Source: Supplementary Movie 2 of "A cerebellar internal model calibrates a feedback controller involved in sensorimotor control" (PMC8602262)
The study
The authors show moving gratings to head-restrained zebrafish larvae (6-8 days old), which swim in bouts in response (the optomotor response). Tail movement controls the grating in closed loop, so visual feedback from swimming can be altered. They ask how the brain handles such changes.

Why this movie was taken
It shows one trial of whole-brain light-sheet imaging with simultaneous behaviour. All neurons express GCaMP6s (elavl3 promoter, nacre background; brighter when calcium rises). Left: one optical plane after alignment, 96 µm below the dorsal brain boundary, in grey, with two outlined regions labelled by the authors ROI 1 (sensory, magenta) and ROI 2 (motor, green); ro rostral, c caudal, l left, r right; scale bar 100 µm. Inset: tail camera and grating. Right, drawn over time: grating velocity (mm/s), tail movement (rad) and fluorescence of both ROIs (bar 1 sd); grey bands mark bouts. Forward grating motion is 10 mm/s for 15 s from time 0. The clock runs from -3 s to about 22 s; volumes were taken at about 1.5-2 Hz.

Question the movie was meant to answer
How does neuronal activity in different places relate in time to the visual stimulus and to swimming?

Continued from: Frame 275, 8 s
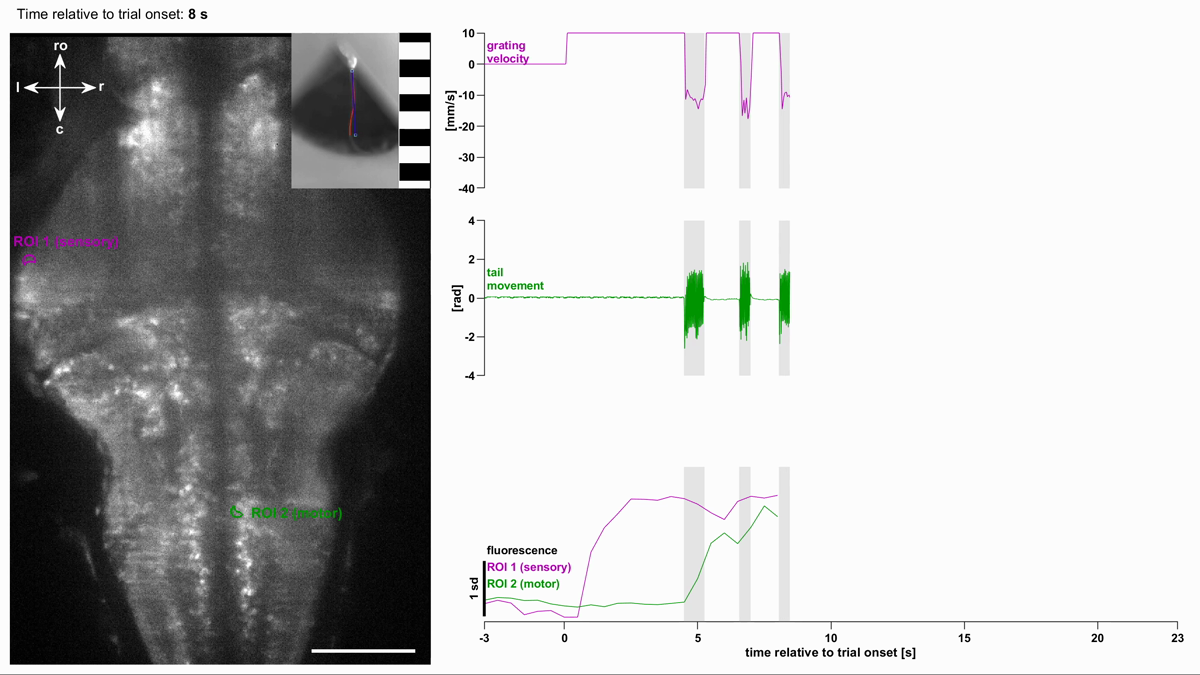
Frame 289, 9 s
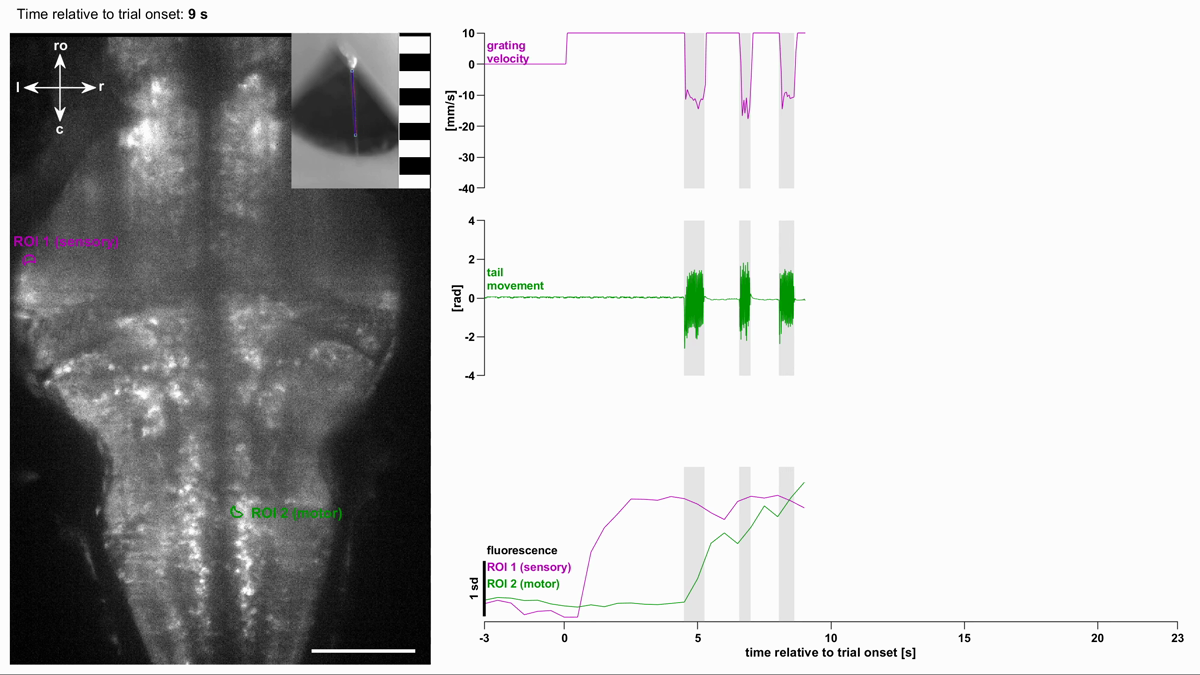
The fish ends its third bout after about 0.55 s, and its two ROIs again change in opposite directions. Calcium in the motor ROI gains about 0.6 sd between 8 and 9 s, reaching roughly 2.1 sd above its pre-swim level, while the sensory ROI slips about 0.2 sd. Diffuse midbrain signal also rises, by about 8%, so the sensory dip runs against a brain-wide brightening and is probably a real drop in activity. It recurs after a longer reversal of flow than in the second bout, consistent with motion-driven neurons briefly losing their input. Swim-related inhibition remains possible, because tail beating and reversed flow again coincide.

The flanking columns of the caudal hindbrain brighten on both sides by 9 s, after the tail has straightened, so this broader population is probably recruited with each bout.

The motor rise is no larger than the second bout's at a similar lag, despite the longer swim. That weakens simple scaling with bout length, although leftover calcium, its decay and sparse sampling blur the comparison.

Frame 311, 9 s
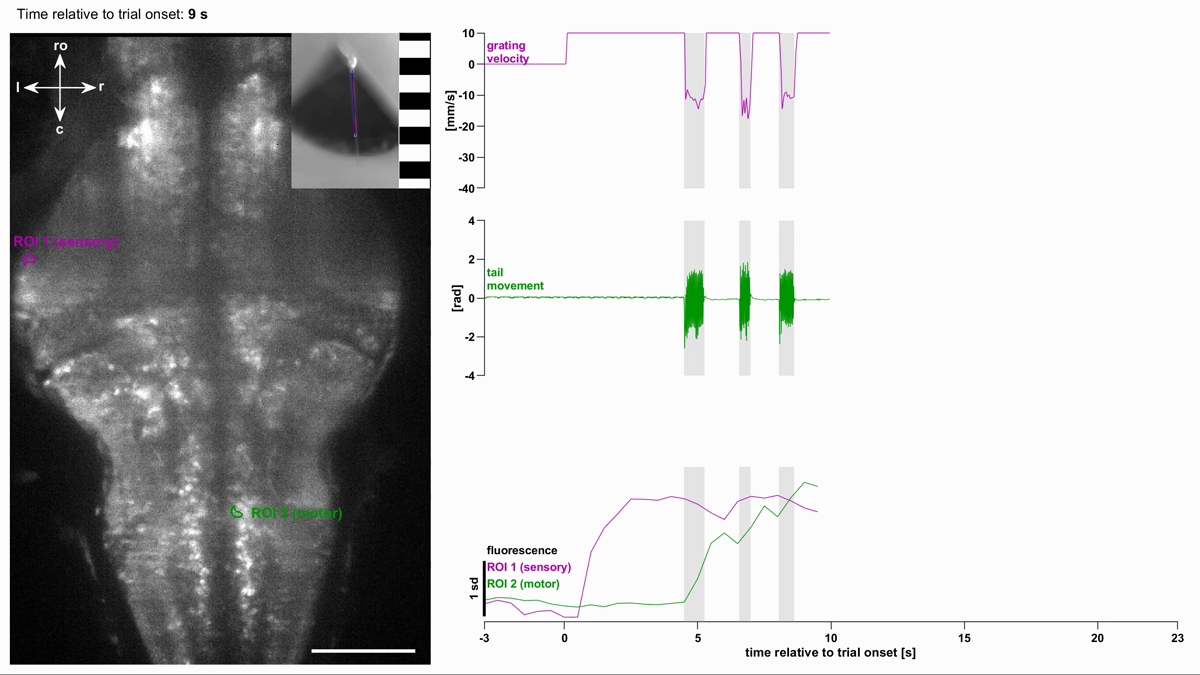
The fish is between bouts again, and its motor ROI has probably stopped receiving the swim drive. The tail has been straight since about 8.6 s under +10 mm/s flow, a pause of about 1.3 s that already exceeds the previous one. Calcium in the motor ROI peaks near 9 s and slips less than 0.1 sd by 9.5 s; it also peaked within a second of the end of each earlier bout. Restored flow therefore does not sustain it, and the slow fall fits GCaMP6s clearing, though weak residual firing could also slow it. Since the signal no longer climbs, the third bout added no more than the shorter second one, further weakening simple scaling with duration.

The sensory ROI loses another 0.1 sd or so, about 0.3 sd since 8 s, although forward flow returned some 0.9 s earlier. The first bout's dip also outlasted the reversal, so delayed recovery is likely, but adaptation or lingering swim-related inhibition cannot be excluded. The flanking caudal columns stay bright.

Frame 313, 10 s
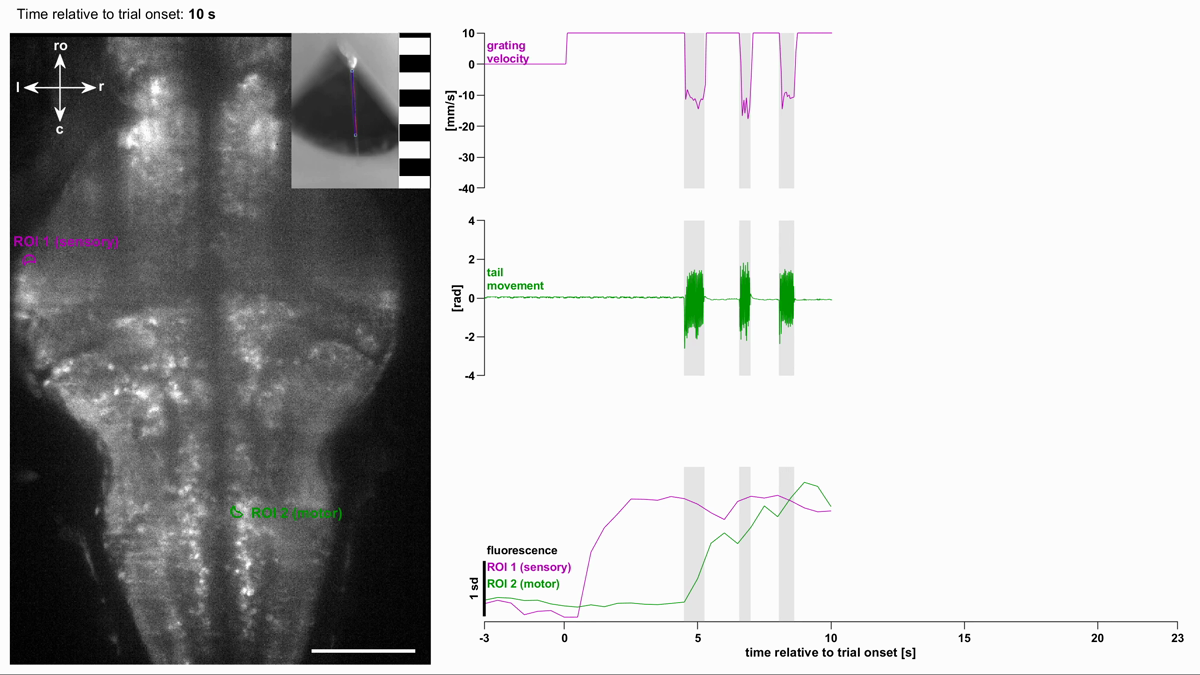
The motor population is now winding down between bouts, even though forward flow still reaches the fish. Calcium in the motor ROI falls about 0.4 sd between 9.5 and 10 s, much faster than in the preceding half second, while the tail stays straight and the grating holds +10 mm/s. It remains about 1.8 sd above its pre-swim level. Losing roughly a fifth of the signal in half a second fits GCaMP6s clearing after the swim command stops, and weakens the case for residual firing. Cells in the flanking caudal columns also dim slightly on both sides, as expected if the wider population shared that command.

The sensory ROI stops falling but does not rebound, staying about 0.25 sd below its plateau some 1.4 s after the bout. After the first bout it had recovered most of its dip by a similar delay, so a brief loss of visual drive explains this dip less completely. Adaptation or fluctuating firing may contribute, though ongoing flow probably still drives these neurons.

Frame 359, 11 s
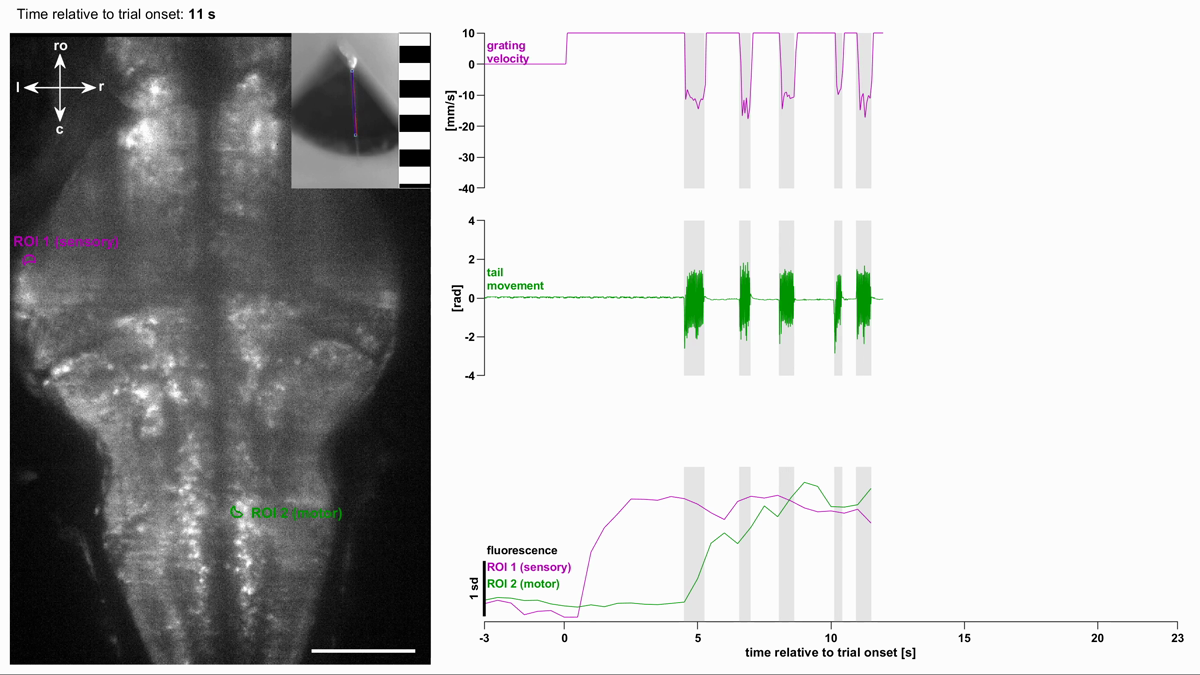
The fish resumes swimming with two bouts in quick succession: about 0.3 s from 10.15 s, then, after only about 0.5 s of restored flow, about 0.55 s from 10.95 s. The tail starts the first of these just after calcium in the motor ROI fell 0.4 sd, so that decline marked a pause rather than the end of the swimming state and again argues against build-up there. The motor ROI then stays within about 0.1 sd through 11 s, probably because brief recruitment offsets GCaMP6s clearing. It gains about 0.3 sd by 11.5 s, across the longer bout, as the flanking caudal columns appear to brighten on both sides.

The sensory ROI holds steady across the short bout but drops about 0.2 sd across the longer one, to roughly 0.45 sd below its plateau. The fifth bout drove the grating to about -17 mm/s, so repeated loss of forward flow probably reduces its drive, though swim-related inhibition or adaptation still fits. Its lower signal coincides with shorter pauses, so bout timing must depend on more than this ROI's activity.

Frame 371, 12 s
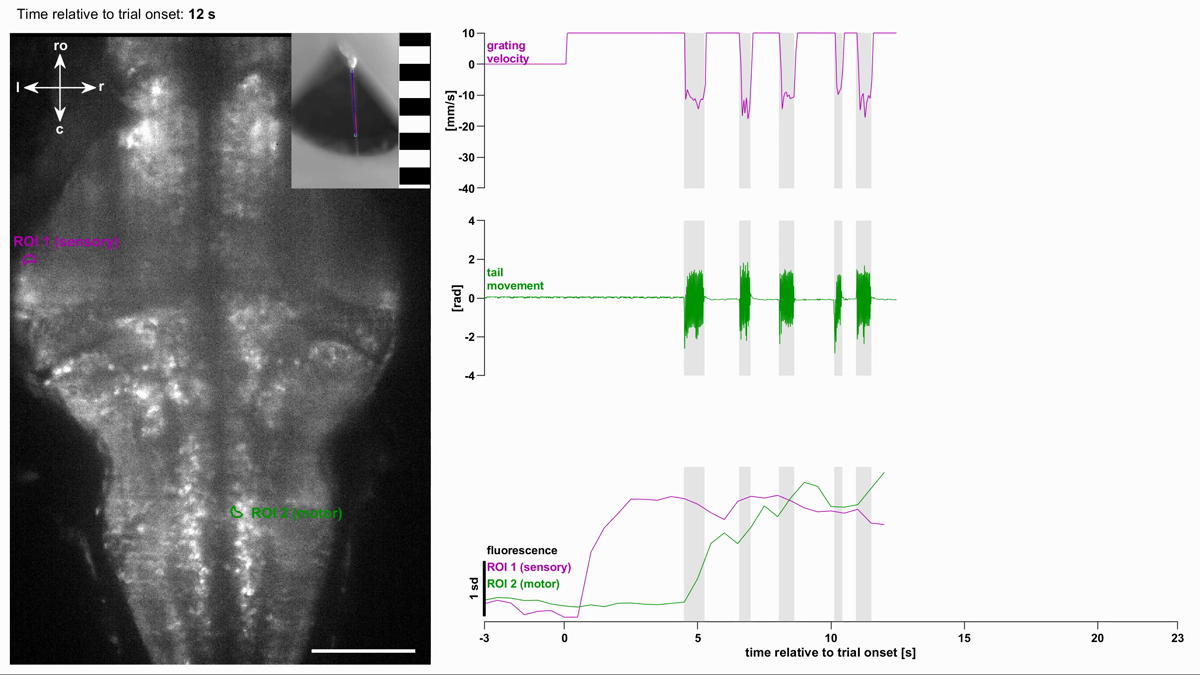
The fish has stopped swimming again, but the motor population's calcium is still climbing from the fifth bout. The tail has been straight for about 1 s since roughly 11.5 s, under restored +10 mm/s flow. The motor ROI nevertheless gains another 0.3 sd by 12 s, reaching about 2.4 sd above its pre-swim level, its highest so far. This late rise probably reflects GCaMP6s lag after a burst that began during the bout, with brief residual firing possible. The total gain since 11 s, about 0.6 sd, resembles the second and third bouts' gains at a similar lag, so these bouts add comparable calcium to what earlier ones left. The flanking caudal columns brighten further with it on both sides, most in their caudal part, so the wider population shares the late rise.

The sensory ROI slips less than 0.05 sd and sits about 0.5 sd below its plateau. One nearly flat step cannot show whether the drop has ended. It has not rebounded by 12 s although forward flow returned, so adaptation or lingering swim-related inhibition may hold it down.

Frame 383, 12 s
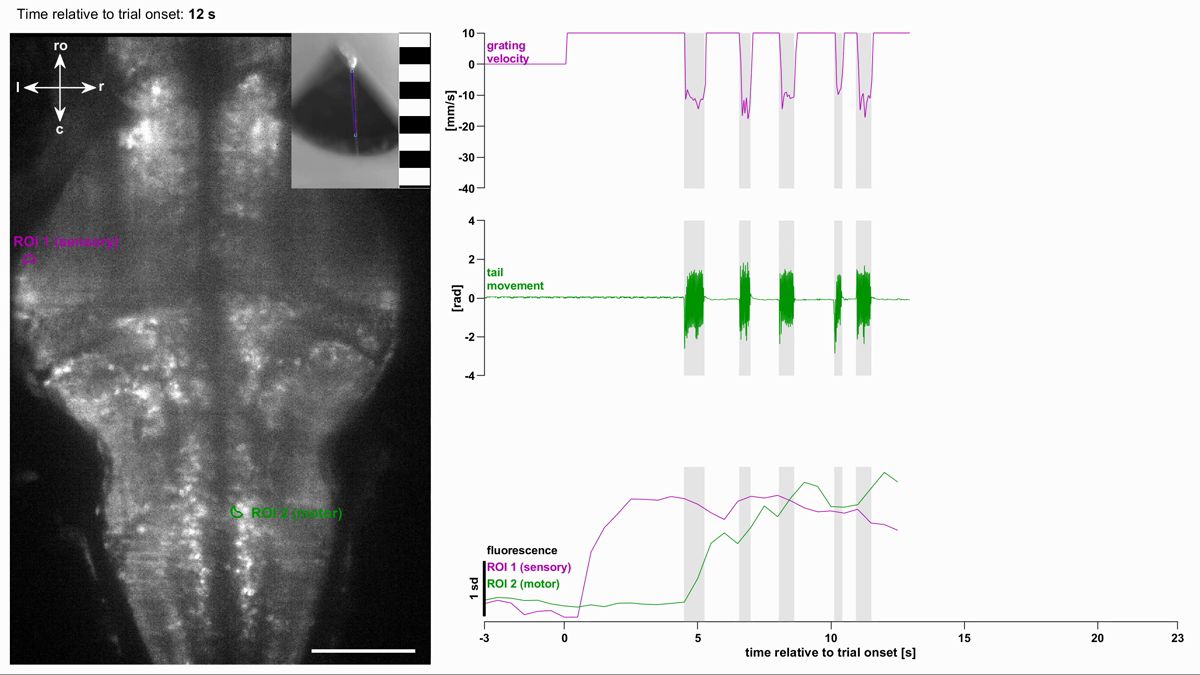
The motor population has passed its peak and begun to wind down, with the fish still not swimming. Calcium in the motor ROI falls about 0.2 sd between 12 and 12.5 s, while the tail has now been straight for about 1.4 s under +10 mm/s flow. The ROI turned down about half a second after the fifth bout ended, much as it did after the first three bouts. This supports GCaMP6s lag behind brief recruitment as the source of the late rise, rather than lasting residual firing. The flanking caudal columns dim by about 6% on both sides, so the wider swim-related population is winding down too.

The sensory ROI slips another 0.1 sd, to nearly 0.6 sd below its plateau, a second after forward flow returned. After the first bout it rebounded at about this delay, so adaptation building over the trial now seems likelier to contribute, although lingering swim-related inhibition or fluctuating firing remains possible.

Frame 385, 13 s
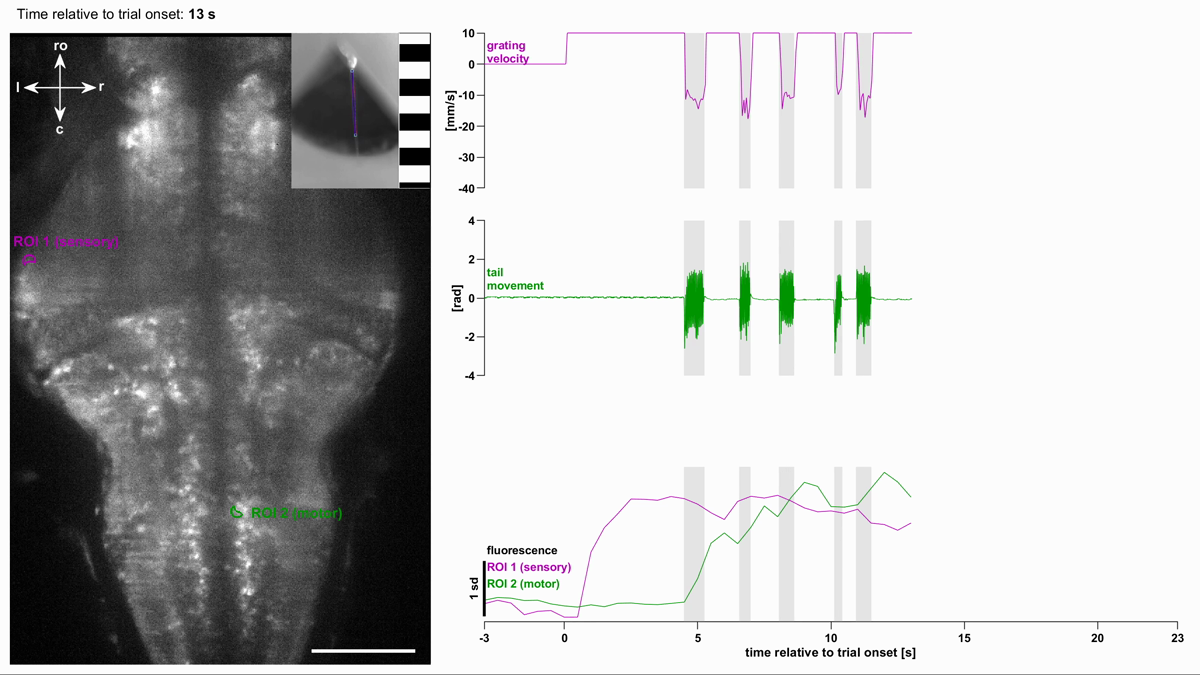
The motor population keeps winding down while the sensory population starts to recover, with the fish still not swimming. Calcium in the motor ROI falls another 0.25 sd or so between 12.5 and 13 s, leaving it about 1.9 sd above its pre-swim level. Simple clearing should be fastest at first, yet this fall slightly exceeds the one before it, as also happened after the third bout. A little residual firing, or GCaMP6s still responding to the last burst, may have slowed the first half second, though the difference is small. The flanking caudal columns dim by a further 5 to 8% on both sides, in step with the ROI, as expected if one swim drive had stopped for all of them.

The sensory ROI regains about 0.1 sd, some 1.5 s after forward flow returned, but remains about 0.5 sd below its plateau. An upturn under unchanged flow argues against adaptation alone and fits delayed recovery of visual drive or release from swim-related inhibition; one sample could also be fluctuation. The pause now roughly equals the longest since swimming began.

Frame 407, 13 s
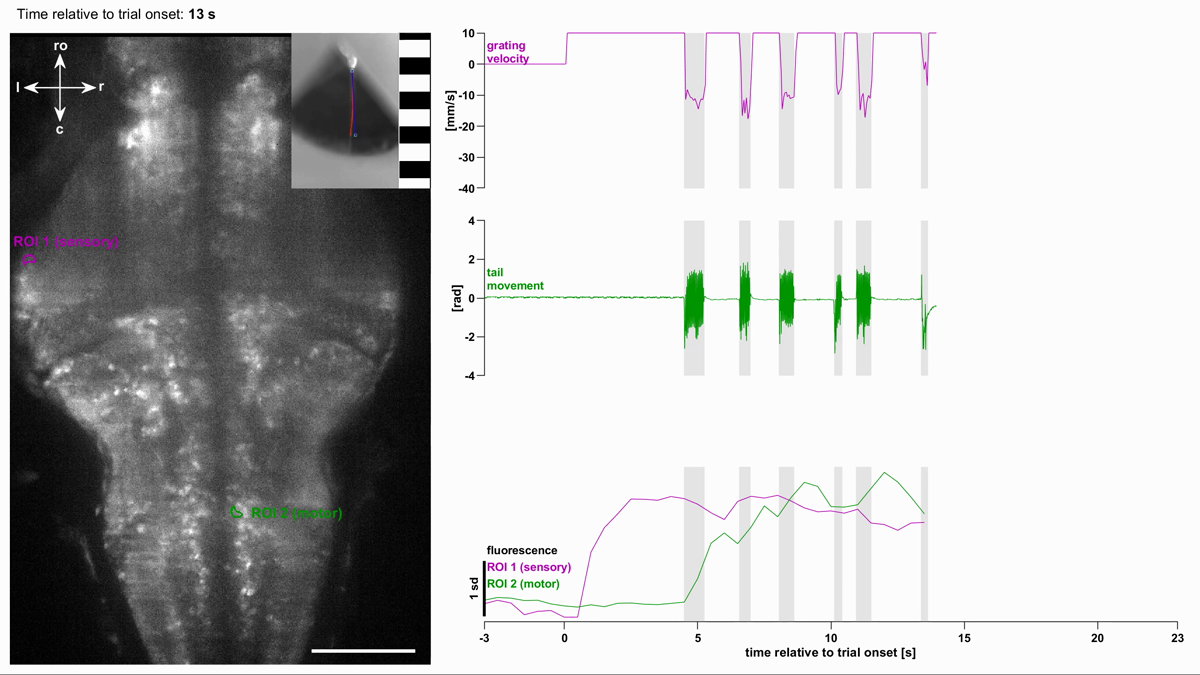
The fish breaks its longest pause since swimming began, about 1.9 s, with a different movement. From about 13.4 s the tail makes a few large bends over roughly 0.25 s, reaching about +1 and -2.7 rad. It then stays bent to one side and eases back to about -0.4 rad by 13.9 s, whereas earlier bouts beat rapidly and ended nearly straight. Lopsided spinal drive, as in a turn or struggle, probably replaced the usual left-right alternation. The closed loop briefly swings the grating to only about -7 mm/s before restoring +10, so the fish sees a weaker, shorter reversal.

Calcium in the motor ROI falls another 0.3 sd or so by 13.5 s, to about 1.6 sd above its pre-swim level, again showing no build-up before movement. That sample is too close to onset to show recruitment. The sensory ROI stays flat, about 0.45 sd below its plateau; its earlier upturn therefore offers only weak evidence of recovery.

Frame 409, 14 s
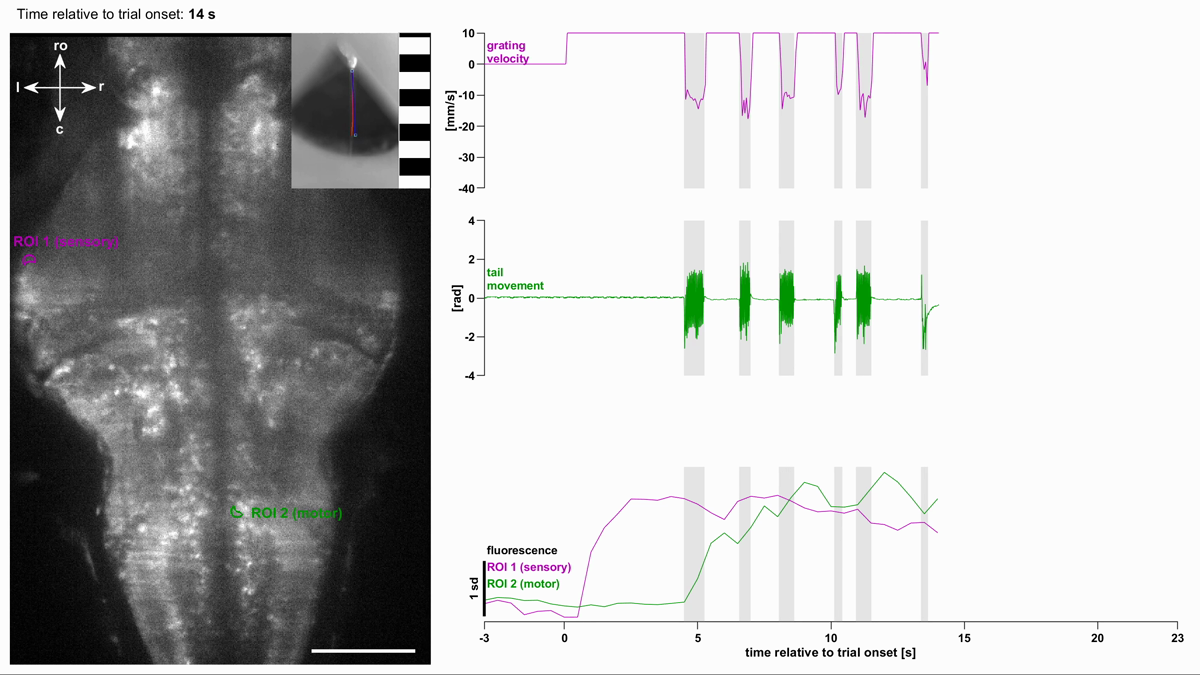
The hindbrain answers the unusual large bends with a different pattern from regular swimming. Calcium in the motor ROI turns from falling to rising, gaining about 0.25 sd between 13.5 and 14 s, while the tail eases back to roughly -0.3 rad under +10 mm/s flow. Its neurons were probably recruited during the bends, with GCaMP6s lag delaying the signal, though feedback from the tail remains possible.

The strongest response is diffuse signal lateral to the flanking columns of the caudal hindbrain, probably neuropil, which rises on both sides by about 50% of its resting level on the left and 40% on the right, more than after any earlier bout. The most caudal part of the flanking columns gains only about 10–20%, whereas the first bout nearly doubled it. Anterior hindbrain clusters brighten about equally on both sides. The lopsided tail movement therefore probably recruits other axons and cells than the swim network, with at most a modest bias to the left. The tissue shifted only about half a micrometre between volumes, too little to explain this, though movement out of the plane cannot be excluded.

The sensory ROI drops about 0.2 sd, to roughly 0.65 sd below its plateau, after only a brief, weak flow reversal. Loss of visual drive alone explains this less easily than movement-related inhibition or adaptation, but fluctuation remains possible.

